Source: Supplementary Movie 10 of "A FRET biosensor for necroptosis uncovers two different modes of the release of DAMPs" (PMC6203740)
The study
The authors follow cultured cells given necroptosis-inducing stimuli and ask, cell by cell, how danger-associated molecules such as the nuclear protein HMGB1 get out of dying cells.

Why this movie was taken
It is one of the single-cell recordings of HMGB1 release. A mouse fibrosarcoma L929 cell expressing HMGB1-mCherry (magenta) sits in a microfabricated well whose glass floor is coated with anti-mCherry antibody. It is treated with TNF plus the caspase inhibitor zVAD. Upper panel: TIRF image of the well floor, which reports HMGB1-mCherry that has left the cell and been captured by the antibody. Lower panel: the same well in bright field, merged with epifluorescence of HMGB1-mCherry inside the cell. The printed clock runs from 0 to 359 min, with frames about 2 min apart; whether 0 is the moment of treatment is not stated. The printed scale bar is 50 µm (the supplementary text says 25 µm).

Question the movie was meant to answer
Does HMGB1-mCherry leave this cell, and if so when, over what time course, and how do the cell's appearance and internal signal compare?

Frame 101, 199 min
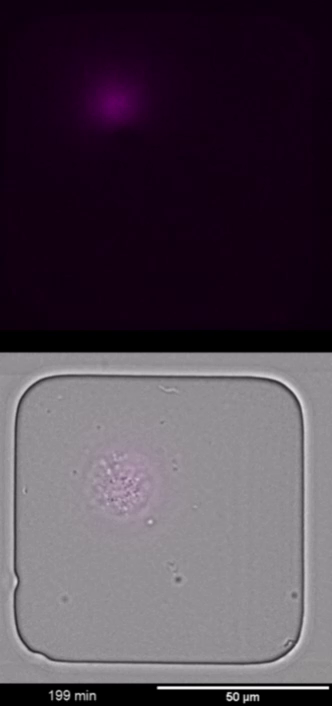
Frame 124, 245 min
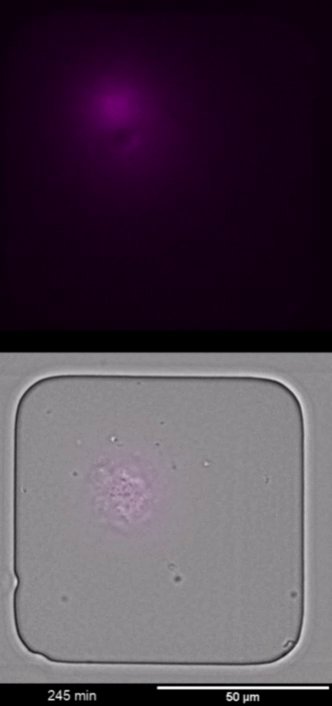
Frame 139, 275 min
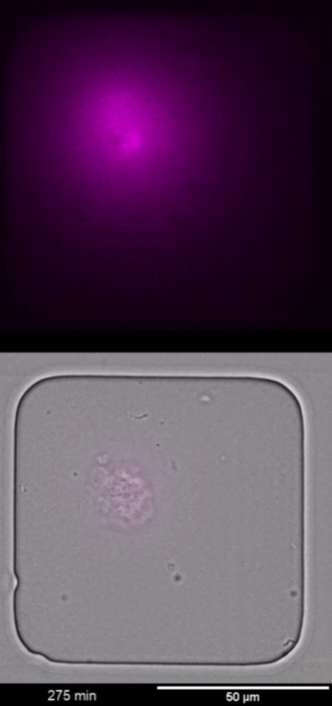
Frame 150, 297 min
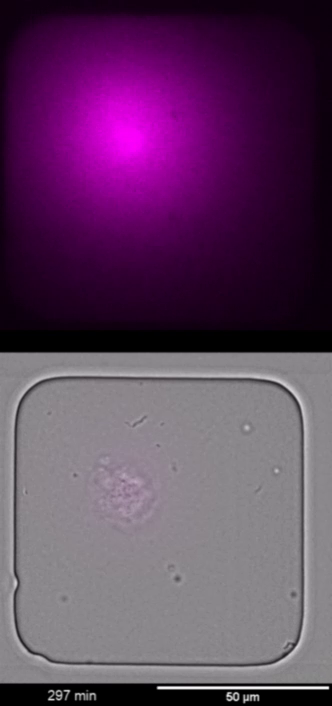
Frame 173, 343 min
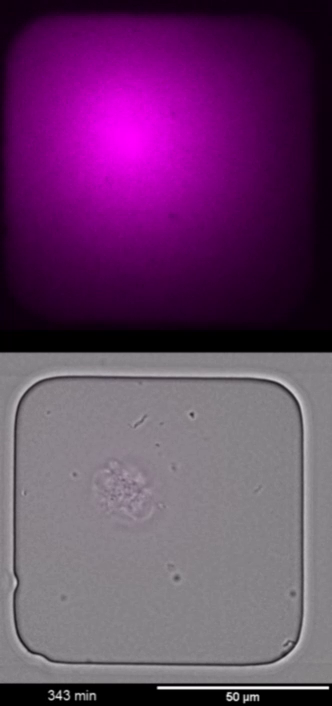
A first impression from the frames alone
The captured gradient widens as well as brightens, which continued supply alone should not cause. Seen: the 199-225 min patch is compact, whereas by 245-265 min the halo has grown more than the original peak, and the late gradient reaches the nearer walls. If a fixed source feeds unsaturated antibody, each new increment should have the same spatial shape, so only brightness should grow. The earlier notes credited the widening to continued supply, which is incomplete. Inference: the effective source changed, for example from a tear close to the glass to release from higher on the remnant or over a broader area. Local antibody depletion near the first peak, or a change from free HMGB1 to slower-binding or chromatin-associated complexes, could also do it. Late display clipping exaggerates the width, but the change is already visible before the centre clips.

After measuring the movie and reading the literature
Two releases, then saturation, widen the halo
In the one slow-release cell filmed, a sharp puff of HMGB1 is caught at one spot within a single two-minute frame, a broader and slowly accelerating release centred about 12 µm away follows within about four minutes, and part of the halo's later widening fits a floor coat or image scale that is filling up.

What could not be tested comes first. There is one sustained-mode movie, no raw data and no calibration, so the two-site sequence is 1 of 1 sustained cell, its generality is unknown and its cause is inferred. A new held-out test of saturation was only partly passed.

A necroptotic cell spills onto an antibody-coated floor, and the stain's shape records where the spill arrived. The reader's observation holds: the stain widens from 23 to 41 px by frame 124 and 53 px by frame 139, before clipping.

Seen early: at frame 101 a compact footprint (6.9 µm) appears in one frame and then stays nearly constant for about 50 min. From frame 103 new signal is centred about 12 µm away, is about twice as wide, and accelerates. The shift survives five masks, and a scaled-down copy of the pulse is recovered narrow on both clean noise samples; a third sample, which contained real growth, read broad. Occupancy is too low for depletion to explain this step. The reader's changed-source idea is therefore supported in this cell. A diffusion-capture calculation allows a small source near the glass followed by a broad one higher up, but height, area and capture rate trade off. Granules burst out near the first spot in bright field at frame 101, with panel registration good to about 15 px. A tear followed by leakage from the wider remnant is a conjecture.

Seen late: increments widen from 50 to 119 px. Dividing by the remaining capacity leaves 44-50 px, and a saturation term cuts ring misfit about threefold. Against this, at the spot already loaded by the pulse, later capture is reduced in all five intervals but less than predicted in four. Saturation probably contributes; a further source change may too. Antibody filling and non-linear display cannot be told apart, and the correction would fail if capture were diffusion-limited.

Movies 8 and 9 (burst cells) also widen, 2 of 2, but show no displaced slow release, 0 of 2.

The nearest known work is the source paper itself. Fig. 9d shows the frames and Fig. 9g plots a jump and ramp. In Supplementary Fig. 8, two of the five slowest control traces step then ramp and three do not. All are fitted with one logistic, which blends the components. What remains new is spatial: a second, displaced, broader footprint in one cell. I found no such analysis in the passages read there or in the group's commentary, and the literature search was limited. Raw TIRF from the other sustained cells would decide it.

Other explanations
(a) One fixed source plus depletion throughout: against, shift and doubling at low occupancy under every mask. 5% early.
(b) Hard clipping alone: against, widening before clipping and in unclipped rings. 5%. Smooth detector or display non-linearity for the late part: open, 25%.
(c) Continued change of source height or area late on: for, the held-out suppression is too weak for saturation alone; against, one saturation constant collapses the widths and no obvious remnant change is seen by eye. 30% as a contributor.
(d) Switch to slower-binding or chromatin-associated HMGB1: weaker capture broadens footprints in the model but does not move the centre 12 µm; authors report histone H3 not or only marginally released. 10% as a contributor.
(e) Desorption and rebinding: against, first spot stable to ~5% for ~50 min. The Methods name antibody loss in the slow decay. <5%.
(f) A settled fragment made the first spot: it has a diffusion-like tail (R2 0.962 vs 0.926), not decisive. 15%.
(g) Drift, focus, codec or weak-signal fitting: spot fixed while increments are displaced; scaled pulse recovered narrow on 2 of 3 noise samples. 5%.

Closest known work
PMC6203740 (source, opened in passages): nearest; same assay, sustained mode >100 min, CHMP4B dependence, and the time step plus ramp plotted. Left as new: the displaced, broader second footprint in one cell, and evidence that late width partly reflects readout saturation.
PMC6551708 (opened in passages): same group's commentary; modes and wells; nothing spatial in those passages.
PMC8167089 (opened in passages): ferroptosis; small pores and ESCRT-III activation precede bursting; sequential damage, no capture footprint.
PMC10365996 (opened by keyword only): spatiotemporal secretion maps around single cells; overlap not tested.
PMC9194532 (abstract only): biphasic HMGB1 release over hours in populations.
PMC10987646 (abstract only): NINJ1 and DAMP release in ferroptosis.

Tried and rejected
A silent gap between releases: rejected, the second component is rising by frame 103. Clipping as sole cause: rejected. Pure saturation as the whole late cause: not accepted, because the held-out pulse-site test fell short in 4 of 5 intervals. Dark-centred increments after frame 152: not interpreted (clipping or bleaching). Remnant epifluorescence as nuclear retention: it rises from 8.7 to 12.7 and then falls, but floor-bound signal may contribute. Exact panel registration failed (350 vs ~365 px). The third noise sample for the positive control was not clean.

